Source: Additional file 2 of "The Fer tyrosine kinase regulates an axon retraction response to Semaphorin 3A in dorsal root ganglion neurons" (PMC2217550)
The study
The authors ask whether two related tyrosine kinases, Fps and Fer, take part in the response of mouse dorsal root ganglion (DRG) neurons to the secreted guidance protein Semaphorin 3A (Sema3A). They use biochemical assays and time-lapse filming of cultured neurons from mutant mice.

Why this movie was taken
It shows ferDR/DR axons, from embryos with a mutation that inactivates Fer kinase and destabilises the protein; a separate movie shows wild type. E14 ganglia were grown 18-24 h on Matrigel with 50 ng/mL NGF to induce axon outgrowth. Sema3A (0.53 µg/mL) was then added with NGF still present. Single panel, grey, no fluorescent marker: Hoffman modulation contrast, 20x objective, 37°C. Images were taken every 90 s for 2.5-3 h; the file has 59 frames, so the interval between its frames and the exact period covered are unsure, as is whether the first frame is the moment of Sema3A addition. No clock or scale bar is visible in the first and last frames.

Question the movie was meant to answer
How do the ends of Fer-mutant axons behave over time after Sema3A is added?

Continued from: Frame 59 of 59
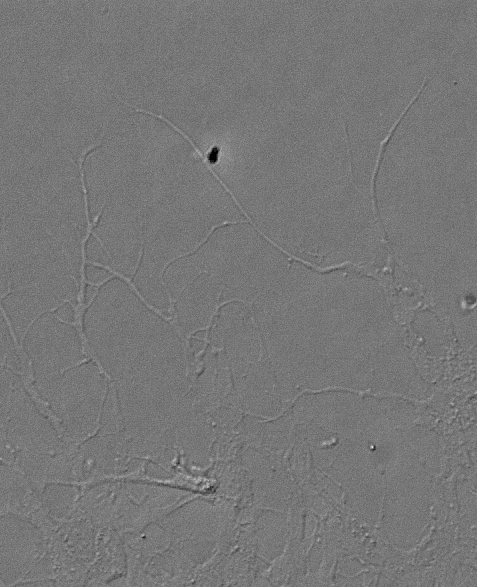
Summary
NGF, through TrkA, supports the growth of sensory axons: actin protrudes at the tip and microtubules consolidate the shaft behind. In other work, Sema3A acts through neuropilin-1 and plexin-A to reduce protrusion and adhesion, and RhoA/ROCK contraction pulls the axon back (PMC4549648). This Fer-mutant arbor first kept growing (frames 1-3). By frame 7 several leaders were withdrawing; by frame 10 the foremost right arm had gone back to its fork, and by frame 15 the left, central and right leaders had all lost much of their reach. The surviving right arm regrew from frame 16, wavered, and by frame 33 was near its starting reach. The cross-bridge then grew into a long new leader (frames 33-49), and the left axons made new arms (frames 46-56). Some tips withdrew again at the end, and several shafts near the base beaded or broke up. At 90 s per frame, frames 15, 33 and 49 fall at about 21, 48 and 72 min. If the file spans 2.5-3 h, they fall at about 36-43, 83-99 and 124-149 min.

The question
The movie answers this partly. Fer-mutant axon ends do not all stay collapsed. Several withdraw early (frames 4-15), then many resume growth: the right arm in frames 16-33, the cross-bridge in 33-49, and the left arms in 46-56. Recovery is uneven: the left axons remain short of their original reach, the central leader does not recover, and the right leader shortens again at frame 59. Inactivating Fer therefore does not prevent retraction, and retraction here is often reversible.

The authors' companion wild-type movie, also 59 frames, behaves differently. Its two main leaders stay near full reach until about frames 28 and 40, then withdraw to the end, the longer one losing roughly half its visible length and trailing a thin fibre, with no lasting regrowth. The pair fits a less lasting retraction without Fer, rather than a weaker start: the mutant axons withdraw earlier. These are single fields with unknown addition times, so whether Sema3A caused the early withdrawal is probable but not shown, and a difference in sensitivity needs counts from many axons.

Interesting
1. Distal axons keep growing while their base is beaded or apparently broken (right leader and cross-bridge, frames 41-59). Growth may be powered locally, or a thin connection may remain. Shafts also bead in the wild-type movie, so beading is not special to the mutant. Confidence is moderate, because focus contributes. A membrane dye with through-focus imaging, photobleaching across the gap, or laser cutting would test continuity and autonomy.

2. A side connection becomes a leader. The cross-bridge, tethered to the central arch by a thin strand, starts a new outward process at frames 34-35 while the strand is still attached; the strand goes by frame 36 and the process then extends far into open Matrigel (to frame 49). Release therefore did not start the growth, though it may have helped it continue, or growth may have broken the tether. Confidence in the order is fairly high, in the cause low. Cutting such links while imaging actin and EB3 would test it.

3. Granular areas, small at first, spread from the base and right side of the field from about frame 10, mostly before frame 33, as shafts there fade. They could be flat non-neuronal cells advancing over or engulfing axons, or axon debris. A granular body that moves along an axon and later rounds up in the wild-type movie favours cells. Confidence is low. Labelling glia, fibroblasts and axons, and repeating the experiment in purified neurons without Sema3A, would distinguish these.

